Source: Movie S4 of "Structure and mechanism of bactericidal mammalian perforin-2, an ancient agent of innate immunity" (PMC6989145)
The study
The authors use cryo-EM, X-ray crystallography, high-speed atomic force microscopy (HS-AFM) and functional assays to study how mouse perforin-2 (mPFN2), a phagocyte protein thought to attack engulfed bacteria, assembles and acts on membranes.

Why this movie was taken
It follows membrane-bound mPFN2 while the pH is lowered. There are no cells: purified recombinant mPFN2 ectodomain was incubated on a supported bilayer of E. coli lipids on mica, where it sits as ring-shaped oligomers (called pre-pores), and imaged in buffer at pH 7.5. About 15 µl of 0.1 M HCl was added to about 120 µl of buffer and spread by passive diffusion, to an estimated final pH of 3.6-4.0. Single panel, no fluorescent marker: the image is surface topography in false colour, with brighter normally meaning higher. The printed clock runs from -10 s to 62 s over 73 frames, about 1 s per frame; 0 s is probably the acid injection, but this is not stated outright. No scale bar is visible in the frames supplied.

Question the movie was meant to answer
Does the shape, height or arrangement of the membrane-bound oligomers change when the buffer is acidified, and if so, when and how quickly?

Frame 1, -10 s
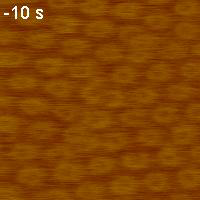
Perforin-2 is a phagocyte MACPF-family protein, normally anchored in vesicle membranes that can meet engulfed bacteria in an acidifying compartment. Here only its soluble ectodomain is present, on bacterial lipids, so any response must come from the protein, the bilayer and the protons. In structural work, about sixteen subunits form each ring. Its P2 domains can bind lipid, while its MACPF domains carry helices that can unfurl into membrane-spanning β-hairpins. In a pre-pore those hairpins are still folded away, so the ring sits on the bilayer without perforating it. The acid probes whether low pH, mimicking a maturing phagosome, releases this lock.

At -10 s, presumably before acid, the oligomers are already assembled and crowd the membrane as separate, similarly sized rounded particles. Several show a lower centre within a raised rim, as expected for rings; others look filled, probably because the tip resolves them poorly. Their tops are similarly and only modestly raised in this display, with no obvious tall or collapsed subpopulation, consistent with a uniform pre-pore state at neutral pH. The central dip alone does not show a membrane hole, because a pre-pore is hollow too. Individual subunits are not resolved, and one frame cannot show whether the rings diffuse.

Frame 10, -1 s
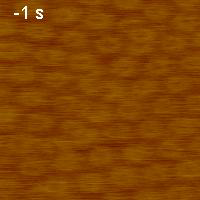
Perforin-2 holds its pre-acid arrangement over these nine seconds. The oligomers remain separate, similar in size and crowded on the bilayer, and through about -4 s most can be followed beside the same neighbours, several still with a lower centre. The small displacements are largely shared across the field, so they fit stage drift better than rings diffusing independently. That partly answers the earlier question: on this timescale the assemblies show little obvious exchange of place, probably because of crowding and lipid contacts through their P2 domains.

Around -2 s the relief between rings and membrane fades everywhere at once, then partly returns by -1 s with the particles still in place. Poorer tip tracking explains this better than a protein transition, so it should not be read as rings flattening or detaching. No lasting change of shape, height or arrangement is evident, as expected if the pre-pores remain locked at neutral pH, though the weaker contrast would hide subtle changes.

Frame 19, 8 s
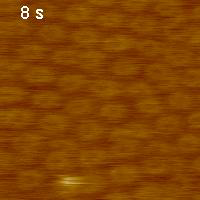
Perforin-2 remains largely in its pre-pore arrangement for the first eight seconds after acid, whose addition is now marked at 0 s. At 0 to 2 s the oligomers show sharply again as separate rings with lower centres, which supports reading the earlier fading as poor tip tracking rather than a change in the protein. Relief weakens again by 5 to 6 s, but the particles keep their size and crowding, so this is not evidence of flattening. The whole field drifts faster after the acid goes in, yet the rings move together. The delay is unsurprising: acid must still spread to the bilayer, and the pH there is unknown.

At 7 s one small feature, absent at 6 s, stands far above its neighbours at or beside a single oligomer, and a similar one is there at 8 s. It could be a first assembly whose protonated subunits have begun to rearrange, but it is narrower than a ring, so loose protein fits equally well. Two scans make a single tip contact less likely; longer persistence, or similar tall features at other rings, would favour an acid response. Nothing here yet shows hairpin insertion.

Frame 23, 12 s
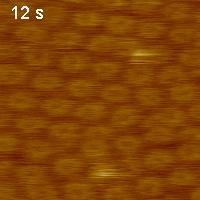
Perforin-2 is probably beginning to respond to acid, one assembly at a time. The tall feature seen at 8 s persists in every frame to 12 s and keeps roughly the same place among its neighbours as the whole field drifts. A brief tip contact is therefore now unlikely. At 12 s a second, similar feature rises at or beside another oligomer well away from the first, while the remaining rings keep their low tops, size and crowding.

Stochastic protonation could explain this pattern: each ring may have to cross an energy barrier before its domains rearrange, so neighbours under similar acidity would switch at different times. Structural work proposes a large rotation of the MACPF domains relative to P2 before the hairpins insert, and the extra height may reflect part of that motion. Adsorbed or partly unfolded protein could also stand this tall, and topography from above cannot show whether the bilayer is pierced. The second feature still has to prove lasting.

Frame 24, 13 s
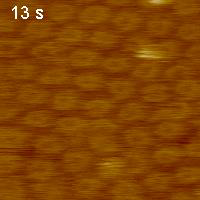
Perforin-2 continues to change ring by ring rather than all at once. The second tall feature, which had still to prove lasting, is found again at 13 s among the same neighbours and stands as high as before. The first, raised since before 8 s, has instead dropped to little above its neighbours and spread out. A third stands up at the edge of the field, where no comparable height was visible a second earlier, but it is cut off there and must reappear to count.

The weakening of the first feature argues against a simple switch of a whole ring to a fixed greater height. Perhaps a loosened domain moves under the tip, so each scan catches a different height. Weakly held, adsorbed protein could flicker the same way. In later work with the same protein at pH 4, pre-pore rings open and close between subunits many times before they convert (PMC9418332), so some instability at this stage is plausible, though no opening is resolved here. All three sites are well separated, so there is no sign that one altered ring triggers the next. The other rings keep their low tops and spacing, and nothing here shows hairpin insertion.

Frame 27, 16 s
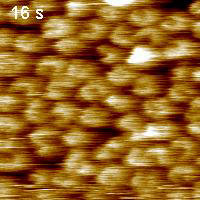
Perforin-2 now converts across the population within about two seconds, starting as scattered single events. At 14 s two features about as wide as a whole ring tower above the rest, one near the edge site raised at 13 s, while the two earlier narrow features have faded. By 15 s roughly ten stand high, some side by side, and the oligomers between them keep their low tops on an unchanged height display. At 16 s nearly every assembly stands out from the membrane. The display also resets between 15 and 16 s, which inflates that last step; allowing for it, relief between assemblies and membrane still rises roughly two- to threefold.

The arrangement changes too. The closed rings, packed in fairly regular rows until 13 s, become a disordered mix of rings, arcs and uneven mounds with bare patches between them, though their number changes little. Whole assemblies rising and rings breaking into arcs fit the pre-pore to pore transition: in later work with this protein on these lipids, conversion adds about 4 nm, takes about 1.3 s per assembly and leaves mostly arcs (PMC9418332). Falling local pH probably set the timing. MACPF rotation and hairpin insertion are inferred from that work, not seen here.

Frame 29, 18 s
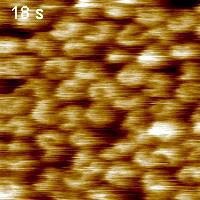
Perforin-2 holds its newly raised state, so the fast population-wide change has given way to a plateau. At 17 and 18 s nearly every oligomer still stands clear of the bilayer beside the same neighbours, all drifting together, with no obvious wave of detachment. Persistence alone could not exclude the display reset, but whole assemblies had already risen at 14 and 15 s, before it. In later work with the same protein and lipids, the raised form is the pore and does not revert (PMC9418332), so the plateau is probably the end state.

Within it, the assemblies are uneven. Some keep a lower centre inside a rim, while others are arcs, including a C-shaped one in the lower part of the field that is open on one side. Breakage is expected, because the proposed model opens the ring so that MACPF domains can turn without clashing with their neighbours (PMC9713709). Noisy tip contact still blurs outlines between scans. Two very tall assemblies persist, one lower by 18 s and the other more compact. They are unlikely to be trapped intermediates, whose reported lifetime is about 75 ms; loosened or attached protein fits better. Hairpin insertion is inferred, not seen.

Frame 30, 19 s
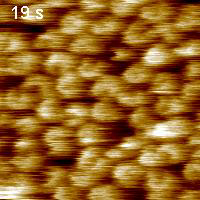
Perforin-2 stays on its raised plateau: over this second nearly every oligomer keeps its neighbours and stands clear of the bilayer as the field drifts together, with no visible loss or merging. What varies is the detail of each top. One assembly with a clear lower centre at 18 s now looks nearly filled, and one that looked like an arc is now a compact mound. A single scan therefore cannot tell an arc from a ring reliably: mobile domains or noisy tip contact can fill or hide part of a rim. It does not follow that the arcs are unreal, since averaging successive scans from 16 to 19 s still leaves several outlines open on one side. Arcs are also the main pore form reported for this protein on these lipids (PMC9418332).

The two very tall assemblies remain, one slightly lower and the other still high but lopsided, so their extra height probably comes from unevenly placed protein rather than a uniformly lifted ring.

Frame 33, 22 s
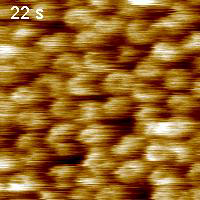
Perforin-2 remains on its raised plateau. The oligomers keep their neighbours as the field drifts, and none visibly detaches or merges. The rings do not sink back, and for this protein that is what completed pore formation should look like: on the same lipids its pores stand about 12 nm above the bilayer, against about 8 nm for pre-pores (PMC9418332). A stable raised height is therefore more likely to be the pore than a stalled intermediate.

Local excursions continue on top of it. One assembly shows only a thin high streak at 19 s, stands well above its neighbours at 20 and 21 s, then is back near their height at 22 s. Such reversal fits a mobile domain or loosely held protein, since conversion itself is reported as irreversible. Of the two very tall assemblies, one is lower by 22 s while the other stays high and looks broader.

The C-shaped assembly is open on its usual side again at 21 and 22 s after looking partly filled at 19 s, so it is probably a true arc, while some other outlines still switch between filled and open. Perforation of the bilayer itself cannot be seen from above.

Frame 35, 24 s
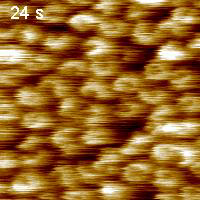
Perforin-2 keeps its raised arrangement, but several assemblies climb further, so the plateau is not uniform. One near the top of the field goes from a pale ring at 22 s to a thin high streak at 23 s and a tall mound at 24 s. Others well apart also stand higher by 24 s, including one already fairly tall. The known transition has no further step beyond the pore, and the reversal at 21 to 22 s shows that extra height can be brief, so mobile domains or attached protein are likelier causes than a new conformation.

Most assemblies still move with the field, yet some small groups now shift by a few tenths of a ring spacing relative to others, more than before acid. Looser packing of arcs and rings could allow this, although uneven tip tracking may add to it. One C-shaped assembly looks filled at 23 s, then arched with its opening facing another way at 24 s, so mobile domains or noisy tip contact are likely there. The C-shaped assembly lower in the field keeps its opening on the same side throughout, as a real arc should. The open membrane patches stay empty, with no visible spreading or detachment.

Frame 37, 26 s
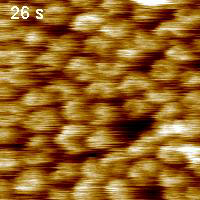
Perforin-2 stays on its raised plateau, while the membrane between its assemblies opens further. The bare patch in the middle of the field nearly doubles in area from 24 to 26 s, as assemblies around it shift or shed protein. No such patch existed among the closely packed rings before acid, so looser packing follows the breaking of rings. The patch lies between assemblies, so it is not a pore seen through a ring.

Several of the extra rises at 24 s prove temporary. Two tall mounds on opposite sides of the field fall to near ring height by 25 s and stay there at 26 s, which fits mobile or loosely held protein. A smaller group, including two close neighbours, remains high, so longer-lived raised states or attached protein exist too.

One assembly beside an open membrane patch was barely raised at 24 s but climbs over both later scans, possibly as a late responder or as protein previously missed by the tip. A nearby closed ring becomes an arch at 25 s and remains one at 26 s, while the persistent C-shaped assembly keeps its opening on the same side. Broken rings, the usual pore form in later work (PMC9418332), probably explain the stable C.

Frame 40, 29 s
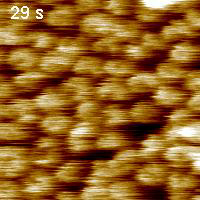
Perforin-2 keeps its raised arrangement, with local height changes that mostly reverse within a scan or two. The oligomers drift together beside the same neighbours, with no visible detachment or merging. One near the top of the field towers at 28 s and is back near ring height at 29 s; another, beside a membrane gap, peaks at 27 s and then drops. Short excursions like these fit mobile domains on converted assemblies, or loosely held protein, better than the conversion itself, which is reported as irreversible (PMC9418332). The two tall neighbours stay high throughout, so they are a longer-lived exception, either a different conformation or attached material.

The persistent C-shaped assembly still opens to one side at 28 s, but looks nearly closed at 29 s, with one part of its rim raised. After many scans open on the same side, one filled scan is better explained by moving protein or tip noise over the gap than by the arc closing. The raised height is itself the expected sign of the pore form, though hairpin insertion below the surface cannot be imaged from above.

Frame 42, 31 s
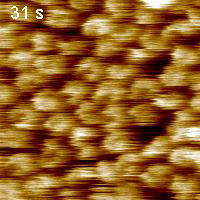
Perforin-2 stays on its raised plateau over these two seconds. The oligomers keep the same neighbours as the field drifts, with no visible detachment or merging. One assembly near the top of the field, blurred into its neighbour at 29 s, is distinct at 30 s and shows a lower centre within a raised rim at 31 s. Raised assemblies can therefore look ring-like as well as broken. In later work on these lipids only about 4% of pores were complete rings and most were arcs (PMC9418332), so a nearly closed arc whose gap the tip does not resolve is as likely here as an intact ring.

The persistent C-shaped assembly is open again at 31 s on the side where it opened before, while the same part of its rim stays high in all three scans. A stable arc carrying one taller part fits this best. The two tall neighbours at the field's edge also persist, so their height is not a brief excursion, though attached protein could explain it.

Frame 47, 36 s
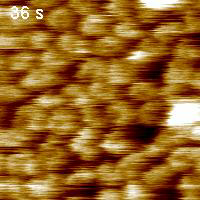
Perforin-2 mostly stays on its raised plateau, but one assembly beside the open membrane patch rises abruptly. It sits near ring height through 34 s, stands higher at 35 s and exceeds the display range at 36 s. Its visible part is already at least a ring wide and is cut off by the field edge. A late rearrangement could explain this, as could protein landing on or peeling from the assembly; its breadth and extreme height, far above the other converted assemblies, make attached material likelier. Neighbouring rings do not follow, so there is no sign of spread.

Of the two tall neighbours just beyond it, one falls close to ring height by 36 s and the other shows only a small bright part at the edge, so their extra height was not permanent.

The C-shaped assembly is open at 32 and 33 s, looks nearly filled at 34 and 35 s, and is notched on the same side at 36 s. A return of the gap in the same place suggests a lasting arc whose opening is sometimes covered by moving protein or blurred by the tip.

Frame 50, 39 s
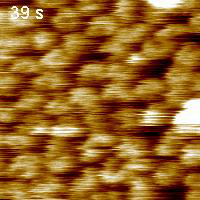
Perforin-2 keeps its raised height, and the abruptly risen assembly beside the membrane gap now looks lasting. It stays beyond the display range in every scan from 36 to 39 s, moving only with the field, as does another extremely tall object cut off at the field's far edge. Persistence rules out a momentary tip contact at both sites. It does not separate a stable rearrangement from firmly attached protein, since their true heights are hidden.

The assemblies do not all hold their places. From 38 to 39 s, those in the lower field near the tall object shift by about a third of a ring spacing, while others in the same rows barely move. Before acid, rings in one row moved together, so arcs and rings now slide past one another, probably helped by the open membrane gaps.

The assembly next to the first tall one stays near ring height through 38 s, then at 39 s shows alternating high and low scan lines. Something there is probably moving faster than one scan, such as a loosened domain or loose protein under the tip. Similar streaks at distant rings argue against spread.

The C-shaped assembly opens to its usual side at 37 s and apparently again at 39 s.

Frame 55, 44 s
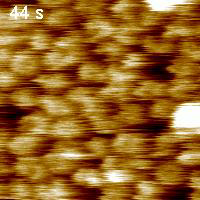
Perforin-2 keeps its raised height from 39 to 44 s, but its arrangement shifts locally. By 41 s the middle and lower assemblies on the side away from the very tall object no longer match their earlier pattern well, after neighbours slid past one another, and from then on the new pattern is steadier. The assembly that flickered at 39 s beside the very tall object is near ring height at 40 s and stays there, so its streaks were transient, from a mobile domain or loose protein. Both very tall objects persist, leaving rearrangement or attached protein possible.

The C-shaped assembly may still be open at 40 s, but in this shuffled region it cannot be followed with confidence afterwards. The compact mound near its former place from about 42 s need not be the same assembly, so there is no evidence that the arc closed. Lower in the field, an assembly stays raised from 42 to 44 s, longer than most excursions.

The membrane gap in the upper field is clearly larger at 40 and 44 s than at 38 s, and another deepens at one field edge where protein showed at 39 s. Protein shifting aside or coming off could open them, though uneven tip tracking could contribute.

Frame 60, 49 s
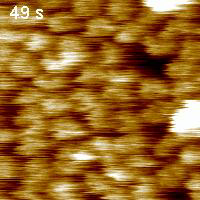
Perforin-2 keeps its raised arrangement for another five seconds. Most assemblies remain beside the same neighbours, with no shared lowering, so the fast response early after acid has not led to a visible population-wide second step.

One assembly in the upper part of the field rises at 46 s and stays partly high to 49 s. The raised protein covers much of its top at 47 s, is more central at 48 s and lies along one side at 49 s, which suggests subunits or loosened domains moving unevenly. Lower down, the assembly that had stayed raised becomes a zigzag of high scan lines at 46 and 48 s, so mobile protein is likelier there than a settled conformation.

A small assembly beside a membrane gap is clear at 44 s, but the gap reaches into its place by 49 s. It may have detached, shifted or lowered; this is not evidence of hairpin insertion. Both very tall objects persist, and the changing outline of one favours loosely attached material over a rigid ring.

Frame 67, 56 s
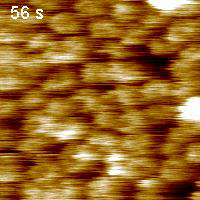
Perforin-2 keeps its raised arrangement to 56 s. Most oligomers drift together beside the same neighbours, and their height neither falls back nor steps up as a population. That is what an irreversible conversion to pores would leave, since the reported pathway has no later step (PMC9418332), though insertion itself is invisible from above.

The uneven assembly in the upper field is high along the same side at 50, 54 and 55 s, with a lower centre visible at 54 s, but is blurred into thin streaks by 56 s. I leaned too far toward moving protein at 49 s; some subunits may be held higher than the rest, with mobile domains or tip noise altering the outline.

Lower in the field, high protein extends along a narrow band from 50 s, becomes clear at 51 s and remains in later scans as a broken line or paired mounds. Part of one rim or two touching neighbours may have risen, though a strand of loose protein fits too. Nearby, two adjacent assemblies alternately brighten and fade before both stand high at 56 s, so that pair is not yet a lasting change.

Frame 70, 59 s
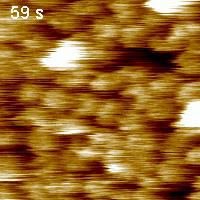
Perforin-2 has one assembly that now rises far above the general plateau. The uneven assembly in the upper field, only thin streaks at 56 s, becomes a tall mound at 57 s, stays at 58 s and broadens beyond the display range by 59 s. Its earlier one-sided height could mean that some subunits rearranged first and others followed. I gave too much weight at 56 s to subunits held stably high. Its final footprint looks wider than a typical ring, so loosened protein or material landing there fits too, though the tip also broadens tall objects.

Most neighbours stay low. A mid-field assembly rises only at 57 s, and of the adjacent pair one fades while the other stays high, so switching remains local and often reversible. The membrane gap spreads toward the new tall object by 59 s, possibly through protein loss, but it shares its scan lines and could be a levelling shadow. Hairpin insertion remains unseen.

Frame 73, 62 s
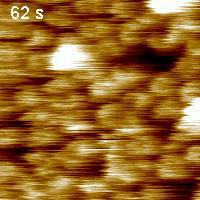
Perforin-2 ends the movie still raised, but its individual assemblies are harder to tell apart. Their outlines blur steadily into streaks over these last scans, and some stretches no longer match from one scan to the next, so whether most keep their neighbours at 62 s cannot be judged. Soft, mobile or loosened protein could cause this, as could a worn or contaminated tip. The assembly in the upper field that rose at 57 s stays beyond the display range to 62 s, so its change is lasting. Its outline still shifts between scans, which fits loosened or attached protein at least as well as a rigid, rearranged ring. Below, the taller of the adjacent pair drops toward general ring height by 61 s and remains lower at 62 s, another reversible excursion.

I gave possible protein loss at the membrane gap too much weight at 59 s: a rounded assembly shows there at 61 s and is obscured again at 62 s, so a levelling shadow or uneven tip tracking is likelier.

Overall, the main response was a rapid, population-wide rise about 14 to 16 s after acid, with rings breaking into arcs and regular packing lost. This matches the pore transition described for this protein (PMC9418332); MACPF rotation and hairpin insertion remain inferences here.

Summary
Perforin-2 is a phagocyte MACPF-family protein whose oligomers rest on the membrane as locked pre-pores until, it is thought, acid in a maturing phagosome releases them. In other work, release opens the ring, turns the MACPF domains by about 180° and inserts β-hairpins (PMC9713709). Here, purified oligomers crowded a bacterial-lipid bilayer as low, closed rings in fairly regular rows from -10 s and kept that arrangement until 13 s after acid, apart from narrow isolated tall features from 7 s. Whole assemblies rose from 14 s, about ten stood high by 15 s, and by 16 s nearly all did, now as a disordered mix of rings and arcs. Protonation probably drove this, after acid had diffused to the surface. Later work with the same protein and lipids found that pore conversion adds about 4 nm and leaves mostly arcs (PMC9418332), so this rise is probably the pre-pore to pore transition.

The assemblies then stayed raised, with brief local excursions, some sliding past one another and shifting bare patches. A few became lastingly very tall, one by 36 s and another between 57 and 59 s. Outlines were much less distinct by 62 s. Hairpin insertion was never seen directly.

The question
The movie answers all three parts. Height: whole assemblies rise between 14 and 16 s, first singly and then together. The tall assemblies at 14 and 15 s share an unchanged display with low neighbours, so their rise is real. The display resets between 15 and 16 s and exaggerates the last step, but relief still grows roughly two- to threefold after allowing for it. Shape: closed rings give way to rings, arcs and uneven mounds at 16 s; single scans are noisy, but averages of successive scans keep the arcs. Arrangement: regular packing is lost at the same step and bare patches appear, while the number of assemblies changes little. Afterwards neighbours are mostly kept for seconds at a time, with local shifts around 23 and 38 to 41 s.

The timing is measured from the marked 0 s, and local pH is unknown. Without a height scale, absolute heights cannot be read, and insertion cannot be judged from above.

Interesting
1. Assemblies convert singly before the population follows within two seconds. Each ring may cross its own protonation barrier, with cooperation among its subunits; the later study saw conversion pass from subunit to subunit in about 1.3 s (PMC9418332), too fast to resolve here. Confidence is high for staggered onset and moderate for the mechanism. The narrow features from 7 s fade by 14 s and may be something else. Rapid buffer exchange to fixed pH values, with per-ring heights and a neutral-buffer control, would test it.

2. One C-shaped assembly kept its opening on the same side in most scans from 16 to 38 s, looking filled only now and then. It is probably a lasting arc, with moving protein or tip noise sometimes covering the gap. Confidence is moderate. Faster, gentler imaging and a disulfide-locked mutant would help.

3. Ring outlines blur late, while a few assemblies become very tall. Acid may loosen domains or make protein aggregate after the first rise. Confidence is high that the tall objects persist, and low that they are protein rearrangements, since debris or a worn tip could contribute. Imaging fresh areas with a new tip, returning to neutral pH and cryo-EM of acidified samples would separate these.

